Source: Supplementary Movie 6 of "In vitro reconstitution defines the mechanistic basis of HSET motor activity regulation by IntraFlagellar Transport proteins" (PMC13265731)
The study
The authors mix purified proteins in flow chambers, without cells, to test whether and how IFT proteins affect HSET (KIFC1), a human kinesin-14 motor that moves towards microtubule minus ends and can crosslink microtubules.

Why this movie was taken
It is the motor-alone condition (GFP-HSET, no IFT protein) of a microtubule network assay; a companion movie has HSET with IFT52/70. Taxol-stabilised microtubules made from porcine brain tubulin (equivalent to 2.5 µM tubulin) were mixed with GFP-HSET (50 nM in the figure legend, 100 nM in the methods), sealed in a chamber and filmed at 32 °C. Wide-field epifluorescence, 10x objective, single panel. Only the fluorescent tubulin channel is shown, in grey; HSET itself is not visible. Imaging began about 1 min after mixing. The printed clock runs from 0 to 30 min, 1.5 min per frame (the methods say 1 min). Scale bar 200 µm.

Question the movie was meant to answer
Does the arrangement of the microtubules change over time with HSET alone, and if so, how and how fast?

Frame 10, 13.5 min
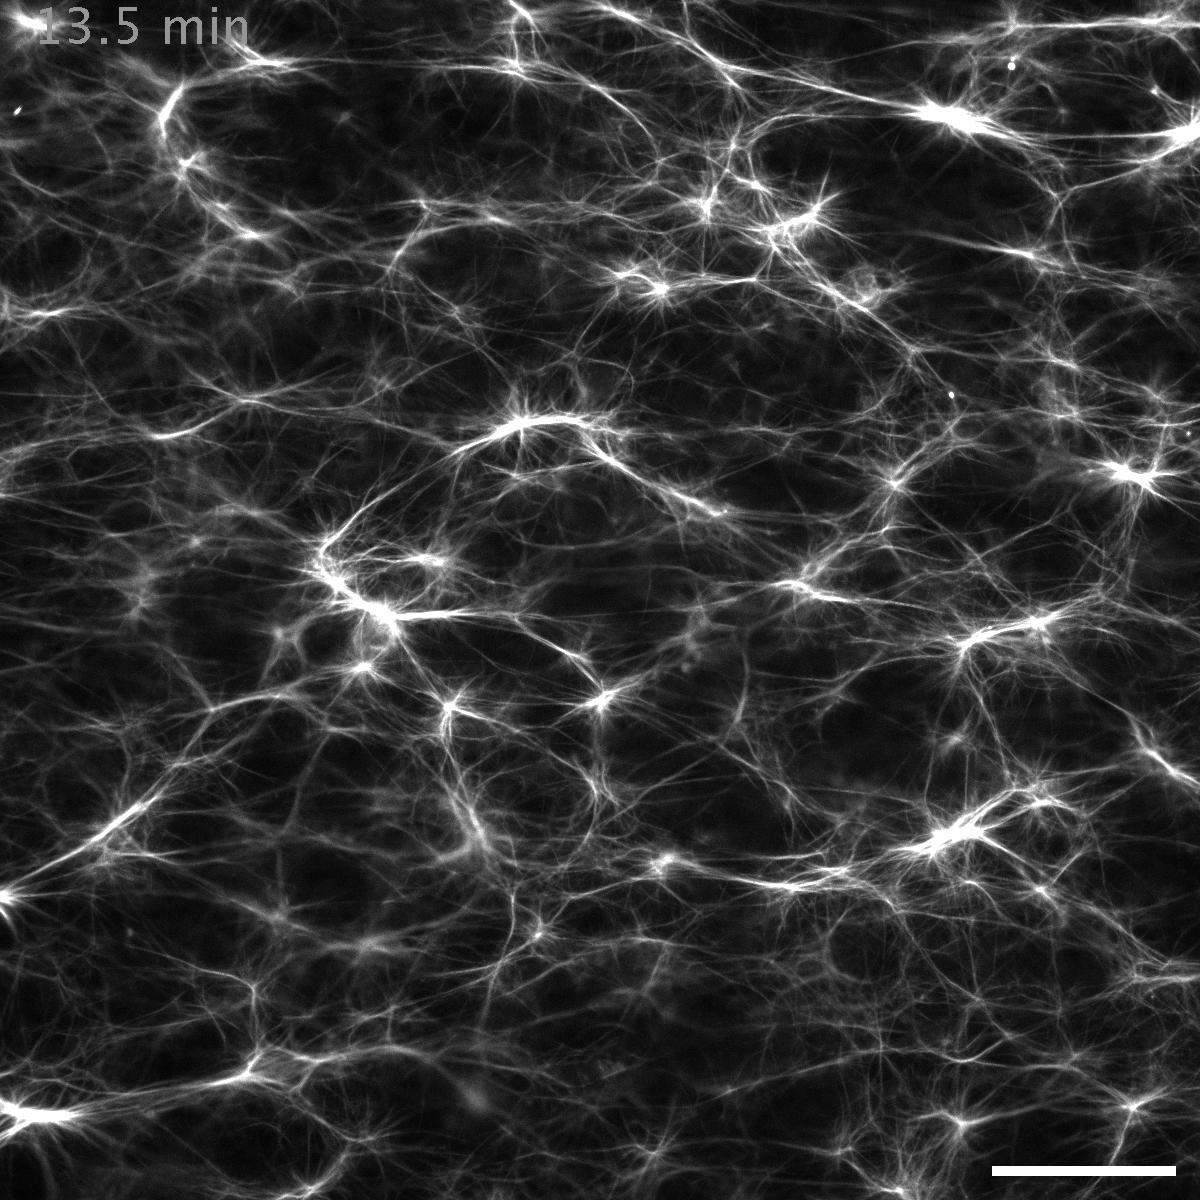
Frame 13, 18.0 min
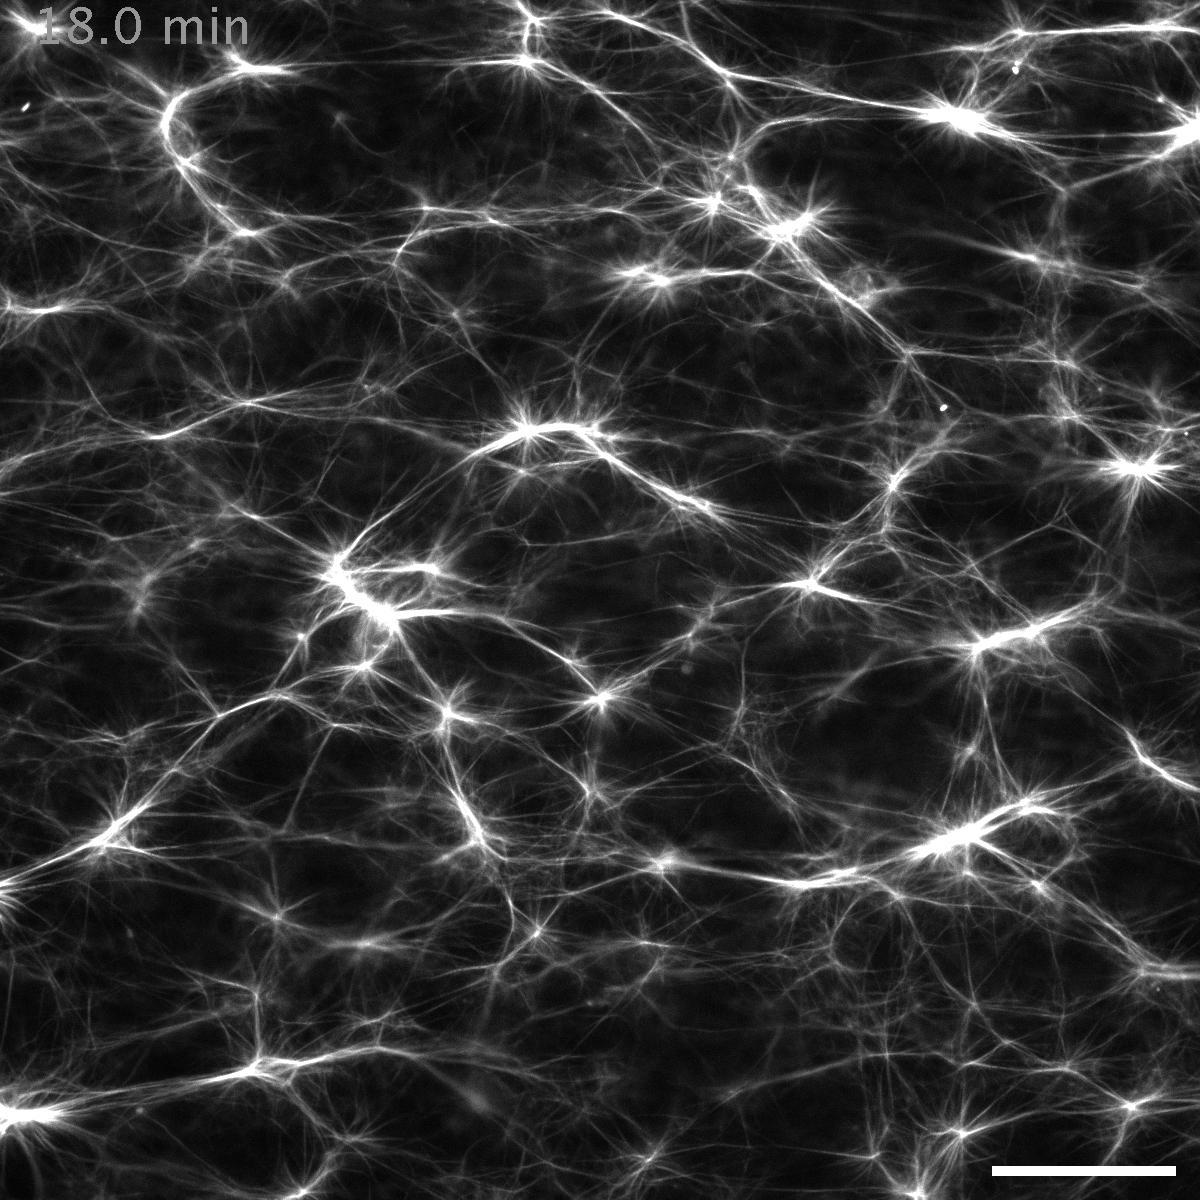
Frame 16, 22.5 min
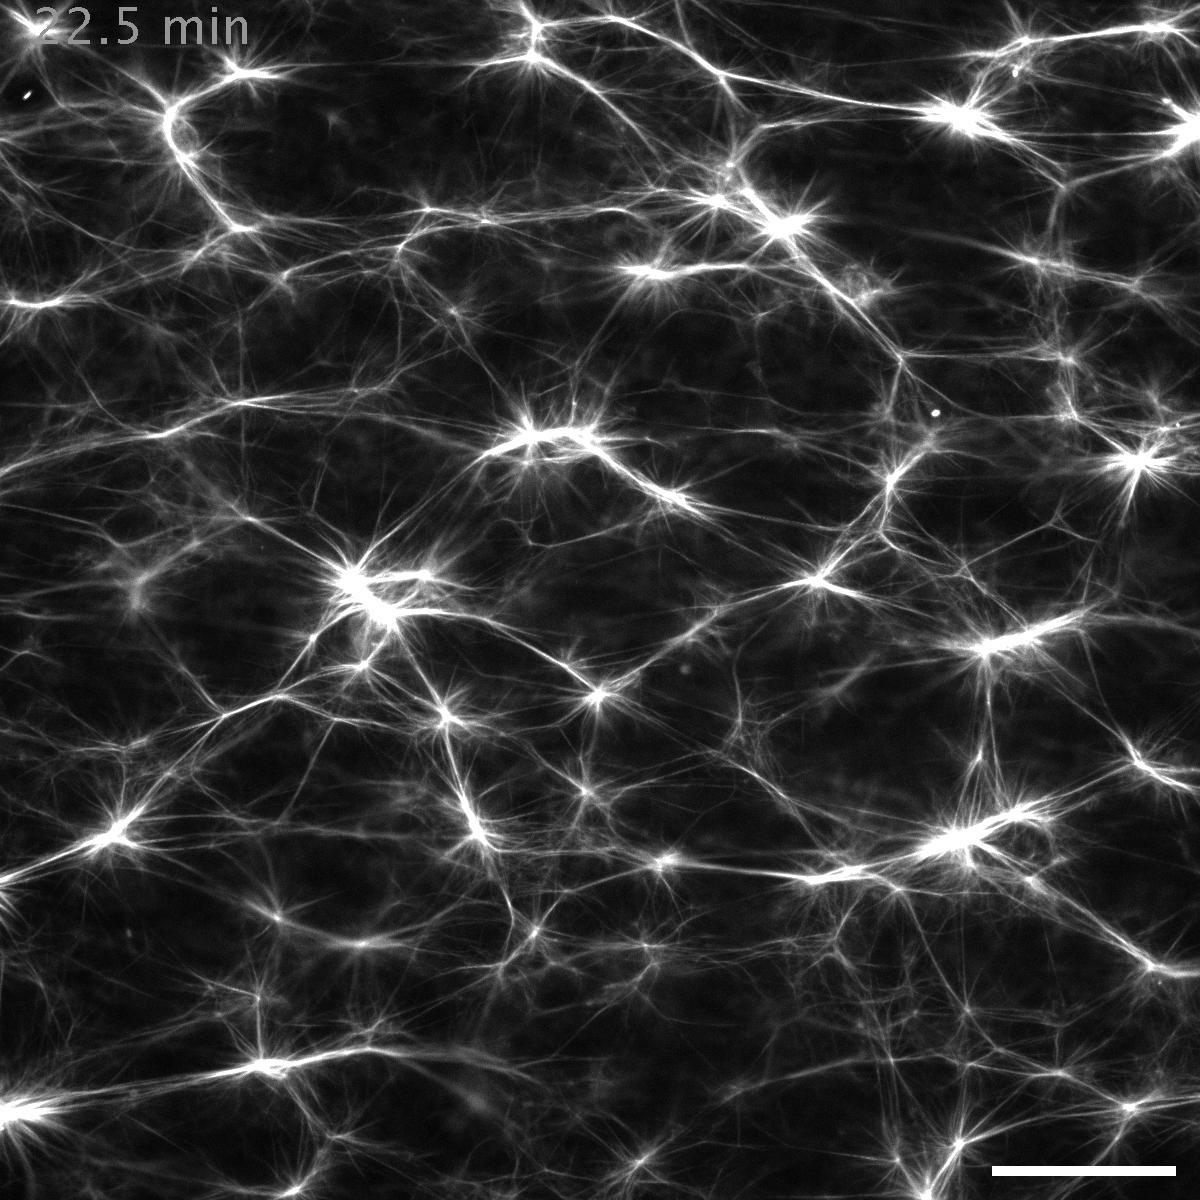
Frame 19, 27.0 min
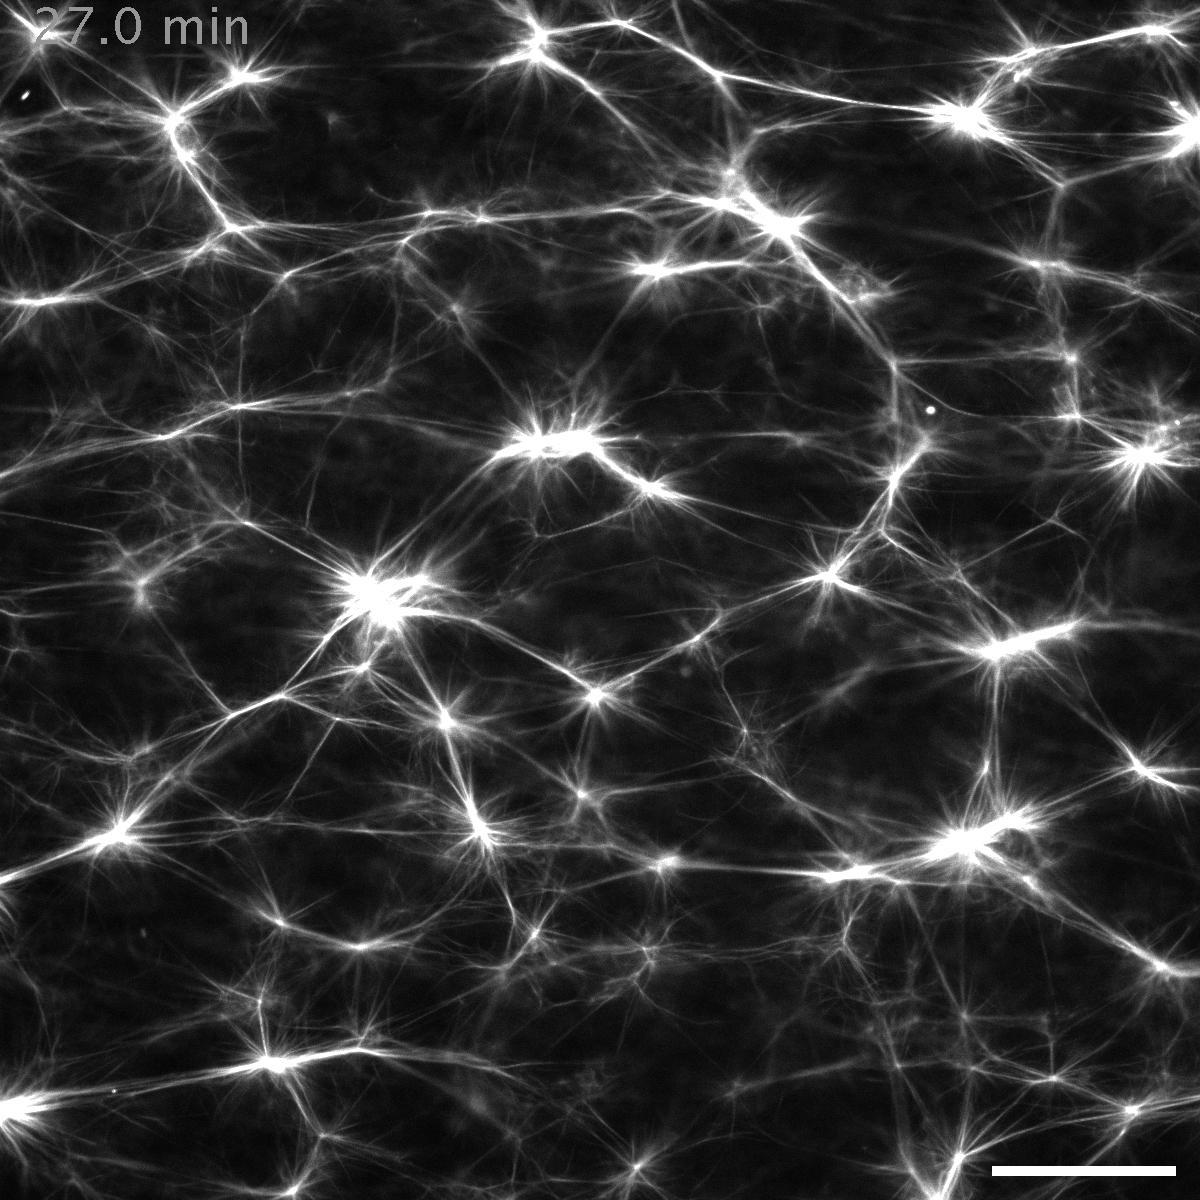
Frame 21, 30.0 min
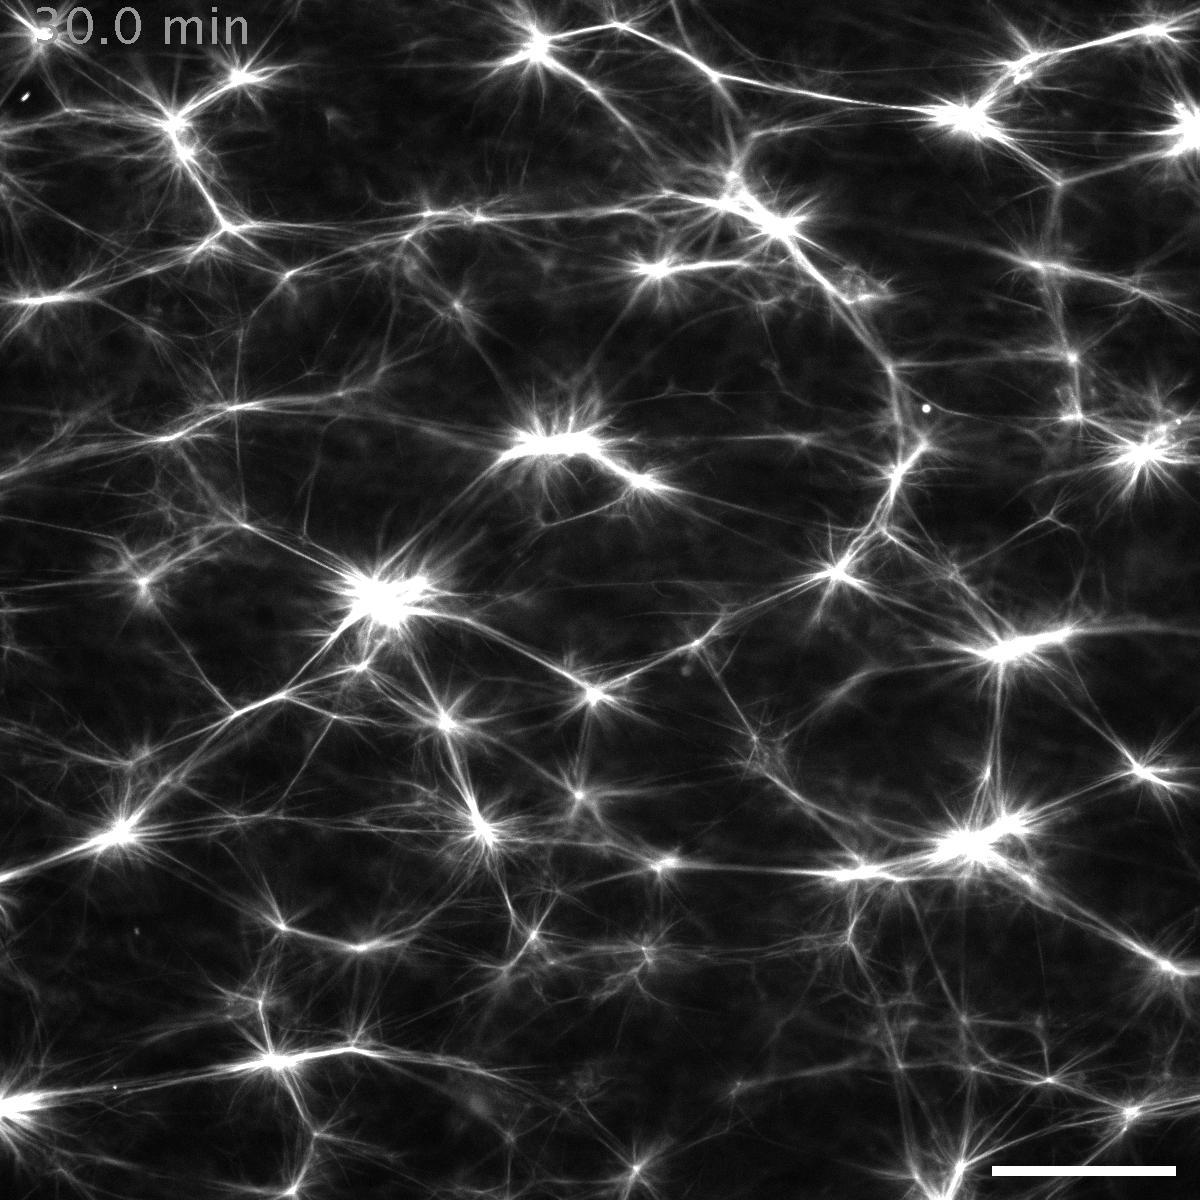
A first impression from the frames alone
Some linking cables first thicken, then lose microtubules into the nodes and become thin bridges. Seen: the cable joining the left-of-centre focus to the arch is thick and continuous around frames 9-13, but by frames 19-21 only a few thin straight strands span the same gap, while both end structures are denser. The cable leading to the large lower-right node also thins at its far part as the dense bar beside that node draws in. Inference: each focus pulls filaments out of the shared cable, so cables are temporary and the network may be heading toward isolated asters. The notes stress that cables persist. Late slowing could then reflect loss of mechanical links as well as taut cables or exhausted mesh.

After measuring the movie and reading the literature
A few microtubule cables thin between growing nodes
In one film of a motor-driven microtubule network, two cables between star-shaped nodes lose more than half of their material at mid-length while the nodes brighten, but only 6 to 15 of 70 links counted in the field thin, so this is local and not the rule.

What speaks against the finding comes first. Only 15 of 70 links followed in this HSET-alone field lose over 30% of their net signal by the end, and 6 of those also fall clearly on gross signal; 38 gain. No link shows the claimed thickening followed by thinning on both measures, and none is nearly lost by 30 min. Flow into the nodes is no more common in thinning links than in others (2 of 9 against 10 of 32 at both ends). Motor and polarity are invisible, the nodes saturate, and there is one field, so cause and mass balance remain untested.

What survives is local. The cable from the left focus to the arch falls from 549 to 192 units of integrated signal between frames 9 and 21 at nearly constant length. The cable from the small lower-centre node to the bar falls from 708 to 286 while lengthening by a third, which alone would leave three quarters. Neither saturates, widths do not grow enough for defocus, and the field dims only 4.5%. Loss is greatest mid-cable and the ends brighten. Texture in both cables moves apart. It moves into the left focus and into the bar; net inflow at the arch and at the small node is not seen. 'Microtubules are lost into the nodes' thus fits one end of each cable. Sliding by HSET towards minus-end-rich foci is the likely cause by inference.

Across the field, stretching between separating nodes is at least as good an account: lengthening correlates with loss, though 9 of 15 thinning links did not lengthen by more than 10%.

With HSET + IFT52/70, one field, 27 of 106 links thin, 18 of them lengthened and none at constant length, and 2 are nearly lost. One diagonal cable drains from 1005 to 2 at mid-length as its ends separate. This is another condition and does not show that HSET-alone cables part.

The paper reports contractile networks evolving to asters and plots contrast. Its enlarged 30-min panel shows the faint bridges, and Supplementary Fig. 3 repeats that panel; no passage found describes them. A simulated interconnected network breaking into clusters and asters is the nearest known result, with extending, narrowing kinesin-14 bundles beside it. This is a small measured case of a known process. Polarity-marked microtubules, replicate fields and longer recordings would decide the cause.

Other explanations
1. Stretching as nodes separate. For: node-bar lengthens 32%; 6 of 15 thinning HSET-alone links and 18 of 27 with IFT52/70 lengthened by more than 10%; lengthening correlates with net loss (rho -0.35, p=0.003). Against: arch-left is nearly constant in length; 5 of 15 thinning links constant and 4 shortened. About 45% as main cause across the field; about 20% for the two named cables together. It overlaps with divergence.
2. Unbundling, or strands zipping elsewhere or out of plane. For: side strands at the arch cable; 9 of 15 net-thinning links do not fall below 0.8 on gross signal, so part of the net loss there may be changed flanks. Against: the +/-30 px sum of the arch cable also falls, 1927 to 1521 by frame 17, though mesh clearing contributes. About 20%.
3. Tighter packing or defocus with mass conserved. Against: integrated signal falls and width grows little. Under 5% for the named cables.
4. Bleaching or display scaling. Against: field mean -4.5%, steady dark level. Under 3%.

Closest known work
Nearest: PMC9958361 (opened at passages). Simulated crosslinking motors: a dense, highly interconnected network breaks into smaller clusters and then asters. Same route; simulated, no single-cable mass in the passages read.
PMC11268426 (opened at passages): kinesin-14 XCTK2 bundles of stabilised microtubules lengthen and narrow, with opposed sliding. Same motor family and divergence; no aster end nodes.
PMC6037785 (opened at passages): HSET bundles preformed microtubules; asters need soluble tubulin. No bridge thinning in passages read.
PMC6198040 and PMC9388136, opened at passages: HSET/KIF11 contractile networks or asters; no bridge thinning in passages read.
PMC9835929 and PMC4764591, opened at passages: kinesin-4 self-tearing; tears in contracting dynein networks.
PMC10014072 (opened at passages): a network between two asters contracts with speed rising from its centre; the asters merge.
Left as new: only the measured mid-cable loss in two HSET cables and its minority count in one field.

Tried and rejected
First census gave no output, rewritten. 'Cables generally thin': rejected, median 1.03. 'First thicken, then thin': 0 of 70 on both measures. Bar-to-large-node link as an example: no net loss. Node inflow as the mark of thinning links: rejected, 2 of 9 against 10 of 32 with inflow at both ends. Divergence as predictor: not significant with HSET alone, absent in links that do not lengthen. Net and gross signals disagree for 9 of 15 thinning links at the 0.8 gross cut. IFT52/70 thinning at constant length: 0 of 27. Mass balance: not possible with saturated nodes. Bleaching, drift, defocus: rejected.

